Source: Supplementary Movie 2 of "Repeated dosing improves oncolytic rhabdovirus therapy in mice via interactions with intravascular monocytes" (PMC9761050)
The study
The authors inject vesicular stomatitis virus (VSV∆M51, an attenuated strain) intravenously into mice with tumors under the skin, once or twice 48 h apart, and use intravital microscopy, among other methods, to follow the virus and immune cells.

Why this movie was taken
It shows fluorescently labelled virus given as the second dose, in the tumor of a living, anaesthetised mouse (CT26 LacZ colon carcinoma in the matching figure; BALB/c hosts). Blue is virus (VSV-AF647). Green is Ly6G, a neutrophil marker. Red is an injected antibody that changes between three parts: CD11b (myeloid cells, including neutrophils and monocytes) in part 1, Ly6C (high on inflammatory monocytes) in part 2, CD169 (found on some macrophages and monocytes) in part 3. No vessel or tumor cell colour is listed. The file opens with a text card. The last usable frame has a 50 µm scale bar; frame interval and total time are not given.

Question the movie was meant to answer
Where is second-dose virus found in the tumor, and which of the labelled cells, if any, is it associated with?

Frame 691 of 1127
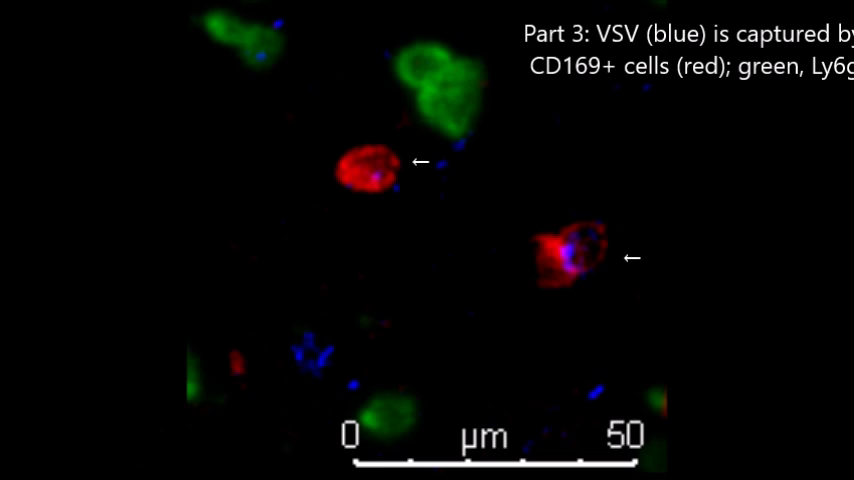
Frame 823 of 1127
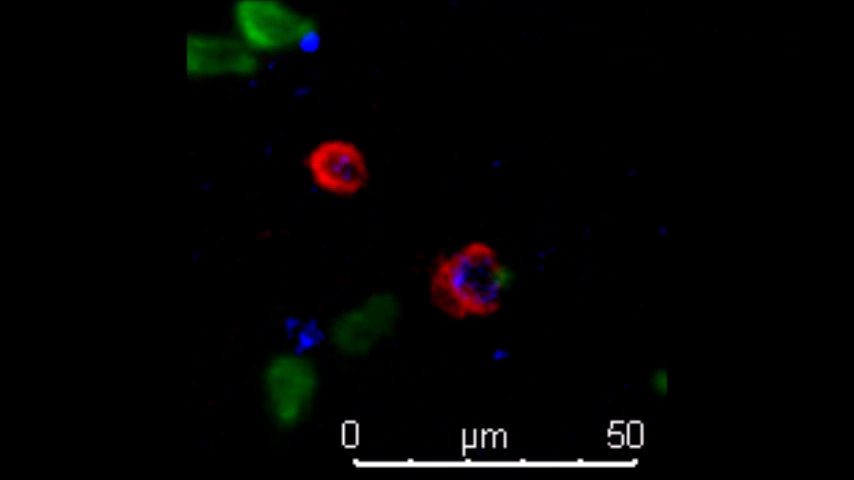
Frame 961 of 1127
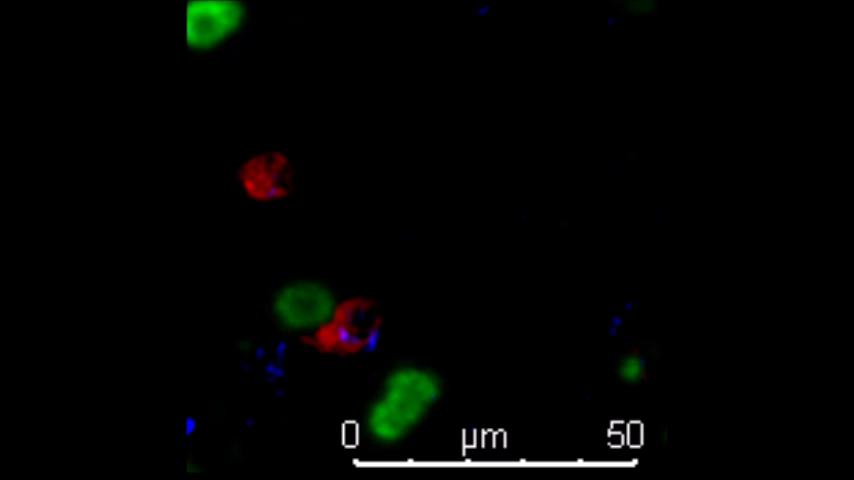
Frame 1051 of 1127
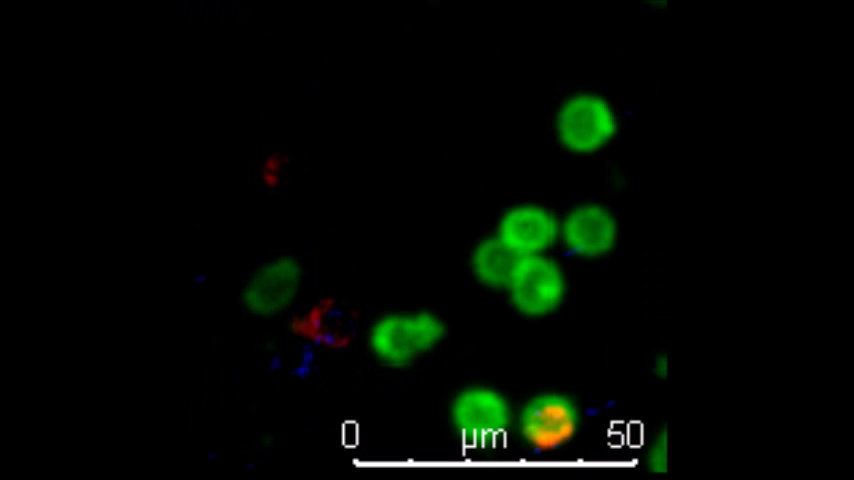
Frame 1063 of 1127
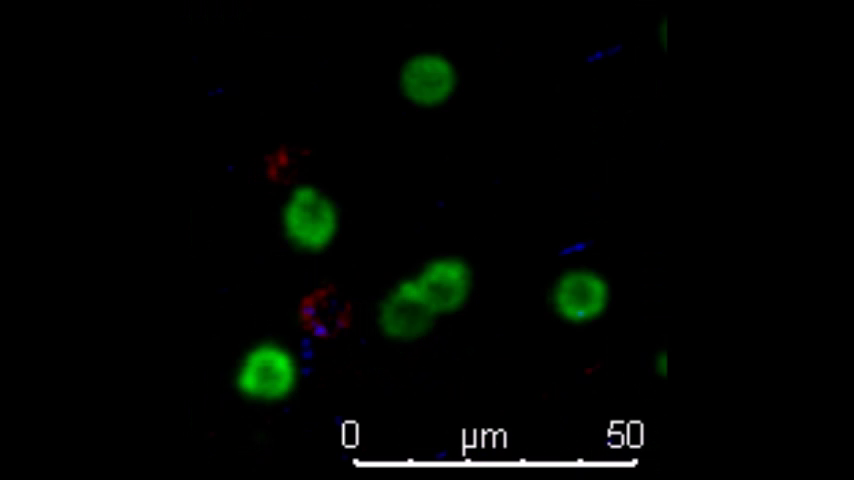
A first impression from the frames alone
A virus-loaded CD169 cell crawls to an unmarked virus deposit, which opens up and seems to become the puncta chain beside it. Seen: the loaded CD169 cell starts roughly 45-50 µm from a ring of VSV that has no CD169 or Ly6G. It moves mostly toward that ring and ends within about 10 µm. The ring loosens into specks (about 902-961). Specks recur in the narrowing gap (996-1051) and then hang as a chain next to the cell (1059-1123). After the shared field drift, they lie several µm closer to the cell, compared with the other CD169 cell. The notes treated ring and chain as separate; the continuity suggests one deposit. Inference: the cell may reach, tether and pull in virus already held on an unlabelled cell, membrane remnant or fibre, so capture would include collecting local deposits as well as virus from blood. One track could also meet the deposit by chance along a vessel, and the specks may not be the same particles.

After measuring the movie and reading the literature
Virus-laden cell crawls up to a virus patch
In one tumor field, one virus-carrying immune cell crawls about 40 µm and reaches a patch of virus that stays nearly in place, but the movie does not show that the cell was drawn there or took the virus up.

What cannot be tested comes first. Attraction needs many cells, and there are two. Uptake needs three-dimensional signal, and one plane is shown. The ring's identity needs a membrane label, which is absent.

What is seen is one encounter. In part 3, one of two CD169 cells, already loaded with virus, approaches a small ring of virus that carries no detected CD169 or Ly6G. Centroid distance falls from 49 µm to about 7-10 µm over a net path of about 40 µm. The ring becomes a line of specks: elongated in 0 of 38 early images and 10 of 15 late ones. Because its horizontal place against static debris stays within a 7 µm band, ring and line are most likely one deposit. The first reader's continuity claim therefore holds reasonably well, although single specks cannot be followed.

The first reader's drift argument fails. It used the second CD169 cell as a fixed point, and that cell moves 14-17 µm. Against debris the deposit hardly moves after frame 931. The first loosening also comes while the loaded cell's edge is 6.6 µm away. The marked line shape, however, comes after contact.

Virus on the loaded cell never rises in absolute terms. It falls with the deposit, with CD169 on the other cell, and with free virus, which suggests focus loss or bleaching. That is not the whole story: the loaded cell's share of the combined signal rises from 0.46 to 0.80 around contact, with its bright specks preserved, and then returns to 0.45-0.58. Uneven focus or some transfer could do this. The return speaks against lasting transfer but does not exclude it.

Both CD169 cells head the same general way although only one has the deposit ahead, so attraction is not needed. I had taken aligned virus streaks as the flow axis, but stationary specks are biased too, so that support is weak. The loaded cell lingers near the deposit without stopping, which is the best argument left for an interaction.

Of three other movies, none repeats it. In Movie 1 a neutrophil crosses wall-bound virus and leaves it behind, a different cell and dose.

The paper already reports crawling virus-bound monocytes and endothelium-bound virus; Fig. 2g shows this cluster unmarked. Scavenging of wall-attached beads by crawling monocytes is published. What remains new is a single encounter with no demonstrated capture.

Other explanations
1. B gathers deposited virus (first reader), about 15%. For: approach, long proximity, temporary rise of B's share 0.46 -> 0.80 and preserved punctum brightness on B, line shape mostly after contact. Against: no absolute rise on B, share returns to 0.45-0.58, drift argument used a moving reference, first loosening precedes contact. Not excluded.
2. Some of the shape change is the ring itself, a live unlabelled leukocyte spreading. This concerns ring identity and is compatible with the main explanation; about 30%. For: hollow, shape-changing outline; Movie 4 has a virus-studded cell with only a weak CD11b rim. Against: no membrane label, hardly moves.
3. The dim Ly6G cell, not B, disturbs the deposit, about 10%. For: green signal within 1 µm in many images from 763, before B arrives. That measure counts any Ly6G cell, including passers-by. Against: the deposit stays compact for about 150 file frames after first contact.
4. Ring and chain are unrelated, about 10%. For: deposit signal reaches zero in 2 images (1015, 1039); specks untrackable. Against: same x offset.

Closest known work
Nearest: PMC3898614 (opened by keyword). Crawling Ly6Clow monocytes scavenge 0.2 and 2 µm beads attached to kidney capillary endothelium and keep crawling with the cargo. Same: crawling intravascular monocyte meets particles fixed on the wall. Differs: uptake was shown; beads, kidney, Ly6Clow.
PMC8485030 (review, opened by keyword): deposits on the vessel wall make patrolling-monocyte crawling more directed; in large vessels crawling runs overall with flow, in microvessels it does not depend on flow.
PMC9761050 (source, opened by keyword): crawling virus-bound monocytes and endothelium-bound virus.
PMC5742122 seen only as a search opening.
Left as new: one unquantified meeting of a virus-loaded CD169 cell with a virus deposit in a tumor, without shown uptake. Six searches returned no such case, which is a limited search.

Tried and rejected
Cell A as drift reference: rejected, it crawls. Median projection for fixed tissue texture: none usable. The debris touches the image edge and its tracker jumps in places, so headings were also computed against the deposit. Frames 889 (noisy) and 925 (tracker jump) excluded from headings. Streak axis as a flow marker: downgraded, as stationary specks are biased too. 'The cell comes to rest': withdrawn, it keeps moving slowly around the deposit. 'Fading together explains everything': narrowed, because B's share rises for a time. Virus/CD169 ratio on B is flat (0.28 to 0.22-0.35), but both dyes may bleach differently, so it is weak evidence.

